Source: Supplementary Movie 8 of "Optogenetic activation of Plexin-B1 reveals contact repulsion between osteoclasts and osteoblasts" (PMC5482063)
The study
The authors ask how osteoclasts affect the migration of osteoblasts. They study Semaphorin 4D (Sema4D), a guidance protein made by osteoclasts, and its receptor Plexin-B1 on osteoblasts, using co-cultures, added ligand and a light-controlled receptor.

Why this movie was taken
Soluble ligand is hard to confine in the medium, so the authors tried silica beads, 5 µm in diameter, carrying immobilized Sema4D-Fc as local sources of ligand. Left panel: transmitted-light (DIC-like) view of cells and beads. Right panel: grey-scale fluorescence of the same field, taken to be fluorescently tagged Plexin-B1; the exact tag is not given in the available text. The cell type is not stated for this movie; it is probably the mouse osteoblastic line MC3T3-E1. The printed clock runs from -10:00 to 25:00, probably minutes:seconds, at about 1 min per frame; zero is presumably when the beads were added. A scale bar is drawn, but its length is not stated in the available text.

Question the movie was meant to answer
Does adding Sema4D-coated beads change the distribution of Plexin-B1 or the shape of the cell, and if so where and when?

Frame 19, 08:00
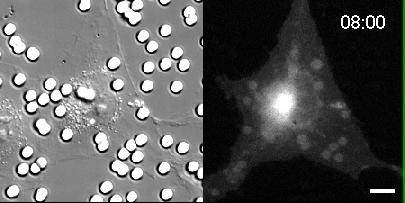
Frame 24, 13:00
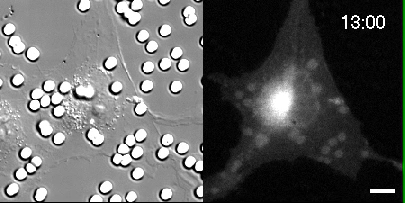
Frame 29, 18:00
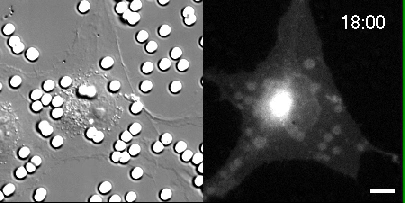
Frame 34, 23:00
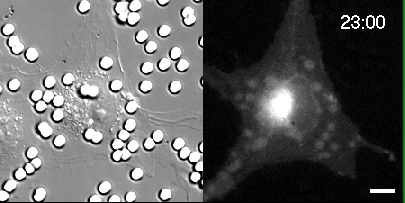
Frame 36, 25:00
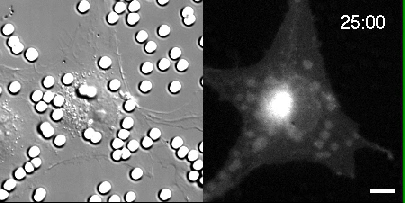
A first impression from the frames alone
A nearly still bead starts to travel inward as it gains a receptor disc. Seen: the bead is dim and almost still until 18:00, gains a disc from 19:00 and then moves a few micrometres inward with its neighbour, while nearby bare-substrate beads barely shift. Inference: clustered Plexin-B1, or an adhesion formed in the same contact, couples the bead to rearward cortical actin flow, so disc onset would mark engagement of a molecular clutch. Against a strict link, beads beside the thin extension moved while their discs faded. The sample is one or two beads.

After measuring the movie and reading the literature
One edge bead starts moving; receptor role unproven
One coated bead at a cell's edge began moving onto the cell in the same minute that its receptor patch widened, but only 1 of 7 beads that gained such a patch late showed this switch, and a moving neighbour had touched it shortly before, so the patch cannot be named as the cause.

The tests that could settle the cause are missing: no tracked control beads, no labelled actin, no isolated edge bead. What follows concerns one cell and, for the event itself, one bead.

The event is real. A bead at the root of a thin extension creeps at 0.2-0.7 px/min through frames 19-29, then moves 1.8 px at frame 30 and about 12 px (near 5 µm) by the end. Its fluorescence rises from 14.7 to 25.7 in the same frame, including on the side away from its neighbour. But receptor was already gathered off-centre in its footprint from frame 15. The new disc is therefore a widening of an older contact, and one frame per minute cannot say whether widening or motion came first.

The first reader suggested that disc onset marks engagement of a molecular clutch. The population does not support this. Of 7 beads that gained a disc late, only this one switched from slow to moving; 5 had already moved and 1 had not moved in the few frames left. Of 13 slow-to-moving switches, only this one coincided with a new disc; 9 were beads with long-standing strong discs that paused and resumed. Beads on the cell do move about ten times faster than bare-substrate beads, yet brightness does not predict speed among 27 disc beads (rho 0.09).

A neighbour is a confounder, not a proven cause. A moving bead touched this one by frame 27 and the pair stayed together. A second edge bead began to move when touched, without a centred disc. Against a general rule, only 3 of 13 switches followed a new contact, 3 of 5 new contacts were followed by clear speeding up, and 8 isolated disc beads moved with no neighbour. The pair's velocities match best of all beads, but two beads not touching it match nearly as well, so regional transport is likely. The cell's right edge there hardly moved, although the lower margin of the extension swept upward.

The best account is that the bead joined ordinary inward transport and its contact widened; what released it is unknown.

The paper shows this field as COS-7 with Plexin-B1-mCherry and plots clustering, not bead motion (Supplementary Figs 7-9 and Fig. 9h). Rearward transport of edge-bound beads is known even with polylysine (PMC5299216), stop-and-go coupling with apCAM (PMC3765355), and a guidance receptor acting as a clutch with netrin-1 and DCC (PMC10875621). What remains new is small: Sema4D beads are carried too, with specificity unshown.

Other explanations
1) Neighbour contact triggers the motion: see best explanation for both sides; 2 of 2 edge beads (22, 26) fit, but not a general rule (3 of 13). 0.35.
2) Sema4D-bound Plexin-B1 itself engages a clutch at disc onset (first reader). For: same-frame rise in bead 22; signal correlates with speed over all beads (rho 0.65-0.77), though this largely separates on-cell from off-cell beads. Pausing and resuming of disc beads would also fit a slipping clutch. Against: 1 of 7 late discs; spot present from frame 15 without transport; brightness does not predict speed among 27 disc beads (rho 0.09, p 0.65). The beads do not activate RhoA and recruit almost no RhoGEF, which bears on signalling but does not test mechanical coupling. 0.1.
3) Edge retraction carries the bead: right edge at rows 125-140 moved only about 1-3 px in frames 24-36, though the lower margin of the extension root swept up about 20 px and may have shifted contact. Under 0.1 as sole cause.
4) Artefact (neighbour's glow, drift, scaling): far half brightens, drift small, black level stable in frames 27-36. Under 0.05.

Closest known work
PMC5299216 (opened, passages): polylysine beads held at the lamellipodial edge of Swiss 3T3 cells are carried rearward at 46 nm/s, like actin (51 nm/s). Same: edge-bound bead carried inward. Differs: no plexin, binding within seconds, about 4 times faster than here (about 12 nm/s). A non-guidance coating suffices there.
PMC3765355 (opened, passages): apCAM beads on growth cones couple to actin flow intermittently after a latency phase. Same: stop-and-go ligand beads. Differs: neurons, trap-held, actin and force measured.
PMC10875621 (opened, passages): the guidance receptor DCC, via shootin1a, grips or slips between netrin-1 substrate and actin flow, independently of signalling. Same idea of a guidance receptor as clutch. Differs: neurons, coated substrate, linker identified.
Left as new: only that Sema4D beads on a Plexin-B1 cell are transported, with no ligand specificity shown. Searches for plexin or Sema4D bead transport found none.

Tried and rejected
My earlier reading that neighbour contact was the main cause: narrowed, because 3 of 13 switches follow contact and 8 isolated disc beads move alone. Drift, repeated frames, display scaling and neighbour's glow: rejected. Edge retraction as sole carrier: rejected. Brightness as predictor of speed among disc beads: none. Radial inward motion as universal: several disc beads (5, 16, 29, 41, 45, 54) moved sideways or slightly outward. Limits: one cell, 1 frame/min; clustered tracks (40, 44) have match scores near 0.46; bead 28 is tracked only from frame 20; the 13 switches use thresholds I chose, and beads near the bright centre (16, 45) have jittery tracks.

